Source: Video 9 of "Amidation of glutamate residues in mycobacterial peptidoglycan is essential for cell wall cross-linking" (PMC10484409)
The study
The authors use CRISPR interference in Mycobacterium smegmatis mc2 155 to lower transcription of murT-gatD, whose products amidate D-glutamate in peptidoglycan precursors. Live bacteria are filmed in microfluidic devices with flowing 7H9 medium.

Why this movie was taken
By file order it belongs to the set (S7-S10) of the CRISPRi-MurT-GatD strain with the knockdown switched on by anhydrotetracycline (ATc, 200 ng/ml). The file carries no caption, so the condition is inferred. Cells in this experiment were labelled in sequence with the fluorescent D-amino acids TADA and HADA, which mark cell wall; the first frame shows only a greyscale transmitted-light view, and whether fluorescence appears later is unsure. Single panel, 100x objective, one image every 10 min; the printed clock runs from 00:00 to 24:00 (hours:minutes). Scale bar probably 5 µm, as in the figures.

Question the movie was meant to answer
How do the cells grow, elongate and divide over 24 h under this condition?

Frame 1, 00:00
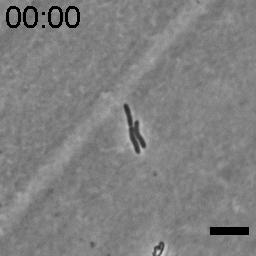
These rods are *Mycobacterium smegmatis*, which elongate by inserting new envelope near their poles, usually faster at the old pole, and divide by building a septum that daughters then split apart. Lipid II carries peptidoglycan subunits across the membrane, and MurT-GatD amidates the D-glutamate in their stem peptides. In other bacteria this amidation favours efficient crosslinking by transpeptidases. If ATc is present, as inferred, dCas9 blocks murT-gatD transcription, but existing enzyme and already amidated wall should persist until growth dilutes them. The movie therefore asks whether elongation, septation or wall integrity fails first.

At this moment the cells look intact. Three slender rods, roughly 3-4 µm long if the bar is 5 µm, are evenly phase-dark, which suggests retained, dense cytoplasm, and they show no bulges or swollen poles. Two lie end to end across a narrow constriction, so they are probably sisters late in division or just separated; the third lies alongside one of them and bends gently. A separate object near the field's edge has a pale interior within a dark outline, perhaps a lysed cell or debris. One frame cannot show growth, nor how long any knockdown has been acting, and without fluorescence here it cannot locate wall synthesis.

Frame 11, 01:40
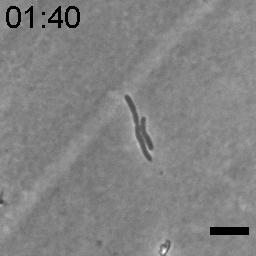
All three cells are still building envelope and elongating, so any knockdown has not yet stopped wall assembly. Over 100 minutes the two end-to-end cells each lengthen by about 40%, from roughly 3.0 and 3.5 to 4.2 and 4.9 µm, and the pair's outer tips move steadily apart. The cell alongside gains less, about a fifth, which could reflect ordinary cell-to-cell variation, since mycobacterial sisters often grow unequally. Without a landmark on the wall, these frames cannot show which poles are growing.

Width stays nearly constant and no pole bulges, so the new wall is apparently holding turgor. Residual MurT-GatD and existing amidated precursors probably still support crosslinking, although the actual degree of depletion is unknown. The cells look paler, but the exposure also varies, so this is not evidence of lost cytoplasm.

No new division is visible. The presumed sisters stay end to end at their constriction, either still attached or simply not pushed apart, and this interval is too short to call division delayed.

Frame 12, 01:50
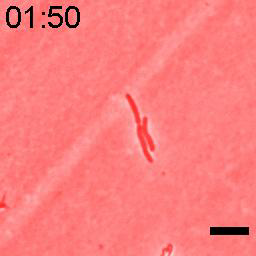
The cells have probably just met TADA in the flowing medium, while their growth continues without a visible break. Signal appears across the whole field within one 10-minute step, and the cells stand out mainly by their phase-dark bodies rather than by brighter poles or septa. This fits free dye, although a display change could look similar, so it does not yet show incorporation. In mycobacteria, transpeptidases, largely the L,D type, exchange such D-amino acids into peptidoglycan. Any label kept after washout would mark existing wall, and later unlabelled wall would then reveal which poles grow.

The end-to-end pair spans only about 3% more length, close to measurement error but in line with the earlier rate. The junction between the presumed sisters looks slightly paler and more offset, possibly late separation, but the changed contrast makes this uncertain. No cell bulges or lyses, so its wall still bears turgor.

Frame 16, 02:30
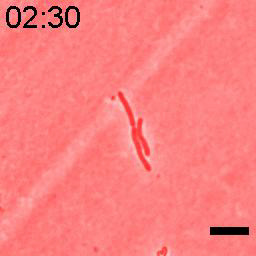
The cells are still making wall and elongating at an undiminished pace, so any MurT-GatD depletion is not yet limiting envelope growth. In 40 minutes the upper and lower members of the end-to-end pair lengthen from about 4.3 to 4.8 µm and from 5.2 to 6.1 µm, at least as fast as before. The cell alongside gains about 12%, from 4.4 to 5.0 µm, so it now keeps pace with the upper cell and its earlier lag was not a lasting defect. Relative to fixed specks, the pair's junction stays put while both outer tips advance, the lower one further. This fits each cell growing, but not a particular pole, since a cell growing at its inner pole would also push its outer tip away.

Width stays even, so new wall still appears to resist turgor. A particle arriving beside one outer pole was probably carried by flow, because that pole remains intact.

The presumed sisters still abut, and no cell shows a new septum. The TADA signal stays uniform, with no brighter poles, so incorporation remains unproven.

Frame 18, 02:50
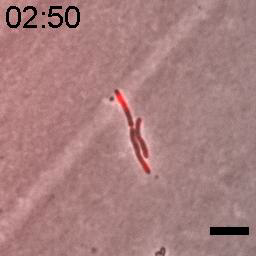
The cells have built TADA into their walls. As free dye clears from the medium after a pulse of about 50 minutes, strong label stays in the outer half of the upper cell and, more weakly, at the outer end of its presumed sister, which settles the incorporation left unproven earlier. Both cells also keep lengthening, to about 5.2 and 6.5 µm, and a dim cap becomes clearer at the upper cell's outer tip, with a fainter one on the lower cell. These caps are probably unlabelled wall added since washout began, pointing to the outer poles as the main growth sites. If the two are sisters, those are their old poles, which normally grow faster in mycobacteria.

The upper cell's labelled stretch, about 2 µm, is much longer than the roughly 0.7 µm it gained during the pulse. Transpeptidases therefore probably also exchanged TADA into existing wall nearby; in M. smegmatis such probes enter mainly through L,D-transpeptidases (PMC6231781). The companion carries only weak, diffuse label although it now grows about as fast, so uptake does not simply follow elongation. No cell bulges or newly divides, so wall assembly and crosslinking still appear adequate.

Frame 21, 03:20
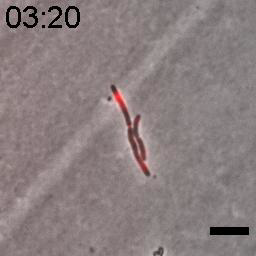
The upper cell is now adding wall almost entirely at its outer pole, which strengthens the earlier reading of its dim cap. Its TADA-labelled stretch stays put relative to fixed specks while the unlabelled tip grows from about 0.5 to 1.1 µm, a gain that matches the whole cell's lengthening, from about 5.2 to 5.8 µm. Labelled sidewall is therefore left behind as stable wall, and new peptidoglycan goes in ahead of it.

The lower cell does the same at roughly half that speed, its outer tip gaining about 0.3 µm. The companion now gains most, about 0.8 µm: both its ends advance by a similar amount, although neither shows a sharp unlabelled cap.

With free dye nearly gone, faint TADA remains at the pair's junction, probably in the inner poles or septal wall. No cell bulges or adds a visible septum, so if murT-gatD is being depleted, polar assembly still tolerates it.

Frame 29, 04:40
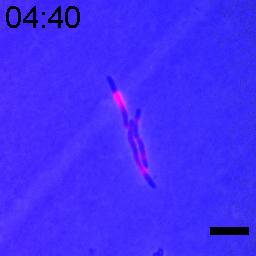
The cells are now loose sisters, and each of the three keeps building wall at its poles while bathed in HADA. The field-wide HADA signal began at 03:30, within ten minutes of the last view, and has persisted unbroken, as expected of free dye in the flowing medium; its incorporation cannot yet be judged. Over the same period the end-to-end pair separated: the lower cell's inner pole has moved about 0.9 µm past its former junction and lies beside the upper cell's inner end. This new tip carries little TADA, so post-pulse growth there probably helped drive the slide.

Old labelled sidewall stays nearly in place while the unlabelled outer caps lengthen to about 2 µm, from roughly 1 µm in the upper cell and 0.5 µm in the lower. The lower cell, earlier the slower, now grows faster from two ends. The companion shows dark caps at both ends too, confirming bipolar growth.

The lower cell reaches about 9 µm without a constriction, which is long for this species and may hint at delayed division, although a septum need not show by shape. No cell bulges, so wall strength still holds.

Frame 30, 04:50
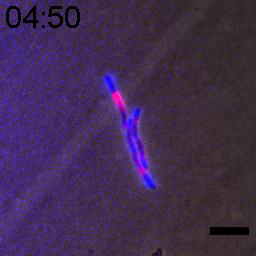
The cells have now incorporated HADA, confirming that the field-wide signal of the past 80 minutes was free dye. As it clears, label stays on the cells, strongest in the outer caps of both sisters, at both ends of the companion and at the lower cell's inner tip. These are the poles that earlier notes identified as growing, so the second pulse independently supports that map. The upper cell's inner half takes up much less, consistent with a slow new pole.

In the lower cell a separate HADA peak lies near mid-length, where TADA is weak. Septal peptidoglycan was therefore probably being made there during the pulse, so this long cell seems to have begun septation although no constriction shows. The companion's middle is less clear, because light from its neighbour overlaps.

Nearly the whole post-TADA cap, over 2 µm, carries HADA, although the upper cell's cap grew only about 1.2 µm during the pulse. Transpeptidases therefore probably also exchanged HADA into peptidoglycan made shortly before. The older TADA-labelled wall carries less, so exchange falls off as wall ages. Width stays even, so wall assembly still looks competent.

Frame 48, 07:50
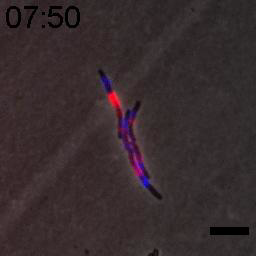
The cells continue to elongate from both poles, but their growth is now slowing and their daughters have not yet come apart. The outer dark caps are wall made since the HADA pulse: about 2 µm on the lower sister and 0.9 µm on the upper, with smaller caps at both companion ends. Behind them, the TADA and HADA bands keep their lengths and order, so sidewall remains largely non-extending. The upper sister's inner pole, earlier the slow one, now extends past its neighbour as a weakly labelled tip about 1 µm long, matching its outer pole; a new pole has probably started to elongate.

The three cells reach about 9-10, 12 and 10-11 µm, a gain of roughly 30% in three hours. Between 02:30 and 04:40 each sister gained over 50%. The lower sister and the companion show slight steps near mid-length, in the lower sister at the HADA peak seen earlier, so septa probably cross both cells already. Healthy cells divide about every 3.6 hours (PMC6978421), so separation looks late, coming some three hours after septal wall was apparently being made. Falling precursor amidation could impair crosslinking and septation, but dye or light stress is possible too. The walls still hold turgor without bulging.

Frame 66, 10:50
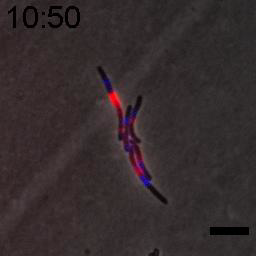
Two of the three cells have now divided, so cytokinesis is delayed rather than blocked. The lower sister and the companion each expose a new inner end near mid-length, and these ends swing or slide past their former partners from about 08:00 to 09:50. This leaves probably five cells of roughly 5-8 µm, except the undivided upper sister, about 10 µm. The lower sister splits just where its mid-length HADA peak lay at 04:50, and HADA still marks the new end. Septal wall was thus probably already being made by then, and the daughters took a further three hours or more to separate.

Elongation keeps slowing at the older tips. In three hours the lower sister's outer pole gains about 0.9 µm, the companion's upper pole about 0.7 µm and the upper sister's outer pole only about 0.3 µm. The companion's new end in its upper daughter adds about 0.4 µm, so division has also made a fresh growing or freely swinging tip. The labelled sidewall bands stay put, and HADA dims, probably from bleaching. Falling amidation could limit polar assembly, but light stress or ageing remain possible. No cell bulges or lyses, so even the new poles hold turgor.

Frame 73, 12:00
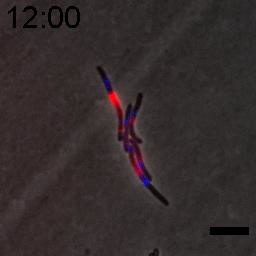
The cells are slowing individually: the two sisters' outer poles are nearing arrest while the other tips still add wall. Over 70 minutes the upper sister's outer pole gains less than 0.1 µm, near the measurement limit, where it once added about 0.6 µm in half an hour. The lower sister's outer pole gains about 0.2 µm, roughly two-thirds of its recent rate. The companion's upper pole advances about 0.35 µm, faster than over the previous three hours. Its upper daughter's new pole and the free tip of the lower sister's upper daughter each move about 0.2 µm, slow but measurable.

The TADA and HADA bands hold their positions, so what growth remains is still polar. No further division appears, and the upper sister remains undivided.

The cells stay dark and narrow without bulging, so elongation is failing before the existing wall visibly weakens. Uneven dilution of MurT-GatD could explain the differences between cells, but cumulative light damage could too, and no control is shown here.

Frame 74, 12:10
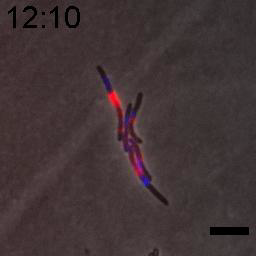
The cells show no measurable growth, division or lysis in these ten minutes. That is informative only as an upper limit: at its early pace the upper sister's outer pole would have advanced about 0.2 µm, which should be visible, so fast polar elongation has not resumed. The companion's upper pole, at its recent rate, would gain only about 0.06 µm, so slow growth there could continue unseen.

The TADA and HADA bands keep their order and positions, and the new poles from the recent divisions stay narrow and intact, so the older wall and the former septa still hold turgor. The cells and medium pale together, which points to exposure rather than lost cytoplasm.

A stalled length does not exclude peptidoglycan repair or turnover, and without a fresh probe pulse neither can be seen.

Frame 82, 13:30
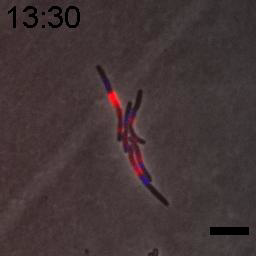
The cells are now sorting into stalled and still-growing individuals. Over 80 minutes the companion's upper daughter elongates at both ends: its outer pole gains about 0.35 µm, and its new pole, made at the recent division, extends about 0.5 µm away from the cluster, although some bending may add to this. The lower sister's upper daughter also advances its free tip by about 0.2 µm while its other end stays put, so this is growth rather than sliding.

By contrast, the upper sister gains nothing measurable at either end and still shows no division, while the lower sister's outer pole adds only about 0.1 µm. Nutrient lack across the channel is thus an unlikely sole cause. Unequal MurT-GatD dilution or light damage, perhaps with different inheritance by daughters, could be involved.

The TADA bands keep their places and no cell bulges, so old sidewall remains stable; HADA dims without spreading, which bleaching, focus or exposure could each explain.

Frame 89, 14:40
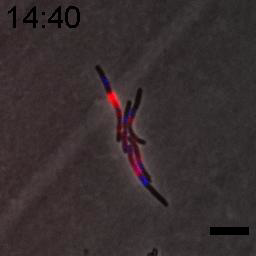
The same individuals keep growing slowly, so the split between elongating and arrested cells persists. Over 70 minutes the companion's upper daughter adds about 0.25 µm at its outer pole, close to its previous rate, and perhaps 0.1-0.15 µm at its new pole, which had just extended about 0.5 µm; some of that earlier advance may indeed have been bending. The free tip of the lower sister's upper daughter gains about 0.15-0.2 µm, an unchanged rate. Both sisters' outer poles move less than 0.1 µm. No new division is visible, and the upper sister remains undivided.

All cells stay narrow and intact, so slowing still precedes any visible wall failure. Limited amidation throttling polar assembly more in some lineages would fit, while a uniform change in medium would not easily spare particular tips; shared light damage could act unequally and stays possible.

Focus was lost for about half an hour before this view. HADA brightens again within its old bands when it returns, without a field-wide dye signal, so focus or exposure probably explains this rather than new incorporation.

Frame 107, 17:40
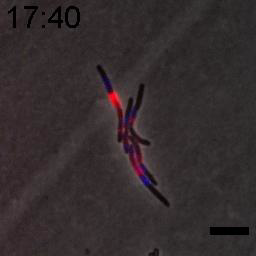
Three of the five cells keep elongating slowly at their poles, so the split between growing and arrested individuals is lasting. After allowing for a small drift of the whole field, the largest single-pole advance is in the companion's lower daughter: over three hours its outer pole moves about 0.6 µm beyond a stationary HADA band. The upper daughter adds more in total, about 0.5 µm at its outer pole and 0.45 µm at its new pole, and the free tip of the lower sister's upper daughter gains about 0.4 µm. These advances are gradual, consistent with continued polar growth.

The two sisters' outer poles, once the fastest, gain at most about 0.1 µm. These cells also carry the strongest TADA, so dye or light damage could explain their arrest, as could greater MurT-GatD dilution during their rapid early growth; so few cells cannot decide. No further separation or bulging is visible, and the upper sister remains undivided, although the companion's lower daughter now bends more sharply near its middle.

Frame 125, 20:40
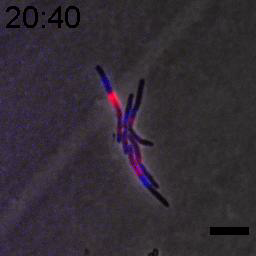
Three of the five cells keep adding wall slowly at their poles, at much the same pace as before, while the two sisters' outer poles remain arrested. Over three hours the companion's upper daughter gains about 0.6 µm at its outer pole and 0.5 µm at its new pole, and the free tip of the lower sister's upper daughter gains about 0.5 µm. The companion's lower daughter adds about 0.5 µm, less than its previous 0.6 µm. Wall synthesis is therefore limited but not exhausted, perhaps sustained by residual MurT-GatD.

Division lags even further: the companion's upper daughter is now about 10 µm long, some eleven hours after its birth, yet shows no clear separation. Small size alone is thus unlikely to explain the delay, and septation or daughter splitting may be more sensitive than tip growth. Both companion daughters bend sharply near mid-length, as cells with a partly split septum can, but packing could bend them too.

HADA appears to strengthen with the background, but the growing tips remain unlabelled, which argues against new incorporation; illumination or display scaling is likelier. A particle now beside the upper sister's inner pole is probably debris, since every cell remains narrow and intact.

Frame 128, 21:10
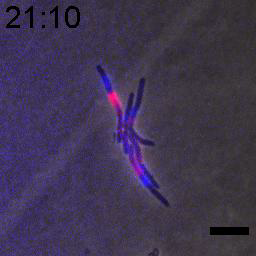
The three slow growers probably continue polar elongation, but half an hour is too short to prove a change in rate. The free tip of the lower sister's upper daughter and both ends of the companion's upper daughter advance by about 0.1-0.2 µm, near the measurement limit but in line with their pace over the preceding hours. The companion's lower daughter shows no clear gain, and both sisters' outer poles remain arrested.

No cell shows a new septum or separates, so division still lags behind even this slow growth. Every cell stays narrow and phase-dark, and the TADA bands hold their places, so the old sidewall still bears turgor.

The HADA-channel signal rises over cells and medium together, unevenly across the field. That fits changing illumination or display scaling better than new incorporation; a fresh dye pulse cannot be excluded, but it should leave label at the growing tips once the background clears.

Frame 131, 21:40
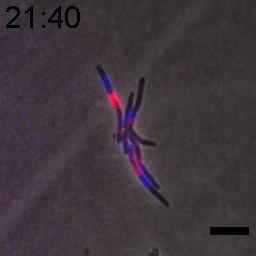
The cells did not take up new HADA, which settles the possibility left open at 21:10. As the HADA-channel signal fades from cells and medium alike, the tips of the companion's upper daughter and of the lower sister's upper daughter return to dark, while the old HADA bands stay in their places. A fresh pulse should have left label wherever wall was being inserted, so the earlier rise was probably illumination or display scaling.

Those tips are still creeping forward: both ends of the companion's upper daughter advance by up to about 0.2 µm and the lower sister's upper daughter by about 0.1 µm, close to the measurement limit but in line with their earlier pace. The companion's lower daughter and the two sisters' outer poles show no clear gain.

No cell adds a visible septum, separates or bulges. Slow polar assembly therefore seems to outlast division, with old sidewall still bearing turgor, although this alone cannot assign the cause to MurT-GatD depletion.

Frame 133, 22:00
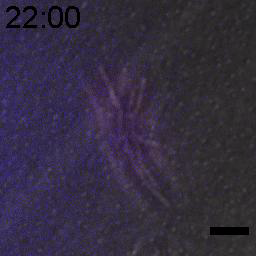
The cells give no readable sign of growth, division or lysis over these twenty minutes, because the field has gone out of focus. They have probably stayed where they were: pale streaks still lie along several of the rods, and the outermost ones end close to where both sisters' outer poles and the free tip of one daughter were at 21:40. That argues against the cluster being washed away.

Losing the dark cell bodies and sharp TADA and HADA bands could suggest sudden lysis with wall breakdown. However, all the cells and the nearby debris blur together, whereas lysis would probably strike cells one by one and leave focused ghosts, with label held in the peptidoglycan. Individual damage still cannot be excluded.

The HADA-channel haze rises unevenly across the medium, so it does not show new incorporation. Whether the slow tips are still advancing, or a septum has formed, must wait until focus returns.

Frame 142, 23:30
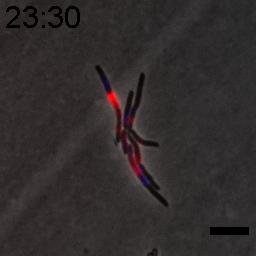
All five cells came through the blurred interval intact, which rules out the sudden lysis left open at 22:00. They are again narrow and phase-dark, and their TADA and HADA bands keep their order, so the old peptidoglycan is still stable and holds turgor.

Slow polar assembly continued. Since 21:40 the companion's upper daughter has gained about 0.5 µm at each end, at least its earlier pace, and now measures 11-12 µm along its bent path; its long outer tip carries neither label, as expected of wall made after both pulses. Over the last half hour both its ends still creep forward by about 0.15 µm, near the measurement limit. The two sisters' outer poles show no advance.

No cell swings free, but division may be further along than the count suggests. The lower sister's upper daughter shows a pale gap and a slight sideways step near mid-length, and both companion daughters stay sharply bent there, so some may already carry septa or have split while packed together. The upper sister still looks undivided after more than 23 hours. Division thus lags well behind tip growth, consistent with limited precursor amidation, though light or dye stress could also contribute.

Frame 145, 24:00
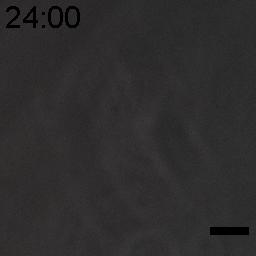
The cells give no readable evidence of growth, division or lysis at the end: focus is lost by 23:40 and does not return, so their last reliable state is 23:30. Sudden death is not the likeliest reading, because debris and all five cells vanish into blur together, and they survived a similar blur around 22:00. This time the broad pale streaks do not trace the rods reliably, so displacement or late damage cannot be excluded.

Up to 23:30, three cells had become at least five. They elongated quickly for about five hours, then slowed unevenly, while daughter separation lagged further, leaving cells of up to 11-12 µm with no visible bulging. TADA and HADA showed new wall entering mainly at the poles while old sidewall stayed in place, and HADA probably marked one septum hours before it split. If MurT-GatD was depleted, growth and division were limited before visible wall failure. Light or dye stress could contribute, and without an uninduced control this movie cannot assign the cause.

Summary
*M. smegmatis* elongates by inserting peptidoglycan near its poles and divides by septation. MurT-GatD amidates the precursors, which in other bacteria favours efficient crosslinking; its depletion here is inferred. Three intact rods of about 3-4 µm grew quickly for roughly five hours. TADA (free dye 01:50-02:30, incorporated by 02:50) and HADA (free dye 03:30-04:40, incorporated by 04:50) showed why they lengthened: labelled sidewall stayed in place while unlabelled wall appeared beyond it at the poles. By 04:40 the end-to-end sisters had slid apart, and at least some inner poles grew too. HADA also marked the lower sister's middle, where it later split, so septal wall was probably being made by 04:40. Elongation had slowed by 07:50. The lower sister and the companion came apart from about 08:00 to 09:50, giving five cells. After 12:00 the two sisters' outer poles were nearly arrested, while three other cells crept on at roughly 0.15-0.2 µm per hour per growing tip. No further clear separation was seen. Cells reached 11-12 µm, narrow and intact until 23:30; focus was then lost.

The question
The movie answers partly. It shows clearly how these cells grow: 02:50-04:50 establish polar insertion, and 12:00 against 20:40 shows arrested outer poles in the two sisters beside slowly growing tips elsewhere. Division was infrequent: two became visible by 10:50, and the upper sister looked undivided at 23:30. Five cells is a minimum, because a pale step in one daughter and sharp bends in two others at 23:30 could be late septa hidden by packing. Healthy cells divide about every 3.6 hours (PMC6978421), so growth and division were both strongly limited, without visible wall failure. The companion movies help with the cause. Videos 5 and 6, with a similar dye sequence and imaging interval, begin at a similar pace (cell area 2.3-2.5-fold by 05:00, 2.7-fold here) but reach about 8-fold by 12:00 against 4-fold here and then fill the field. Videos 7, 8 and 10, with this movie's dye timing and late blur, also stay sparse. Dye or routine imaging alone is therefore an unlikely cause, and knockdown fits. It is still not shown: none of these files carries a caption, the two groups look like separate runs, and only three starting cells were followed here.

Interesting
First, the two outer poles that grew fastest early arrested most completely. Rapid growth may dilute MurT-GatD sooner. Dye damage is less likely, since strongly labelled poles in Video 6 kept extending. The pattern is clear in this cluster, the cause a guess. Tagged MurT-GatD followed in many lineages, with and without ATc, would test it.

Second, the lower sister's mid-cell HADA peak preceded visible separation by about three hours. Septum building may have begun on time while its splitting was late, though earlier splitting could have been hidden between neighbours. I am fairly confident of the peak, less of the delay. A membrane dye with FtsZ or Wag31 markers, beside controls, would separate septum closure from splitting. New-pole growth seems less affected: the companion's division-born pole grew about as fast as its outer pole (0.5 against 0.6 µm, 17:40-20:40), as expected of a matured pole (PMC6978421), but both at roughly the slow rate reported there for immature poles.

Third, labelled stretches exceeded the wall made during each pulse: about 2.2 µm of TADA against 0.7 µm of growth in the upper sister, and over 2 µm of HADA against 1.2 µm. Exchange into recent wall by L,D-transpeptidases, their main route into this species (PMC6231781), is probable, and the upper sister took up far more TADA than the lower. Timed pulses in L,D-transpeptidase mutants, compared with a probe entering through lipid II, would test this.

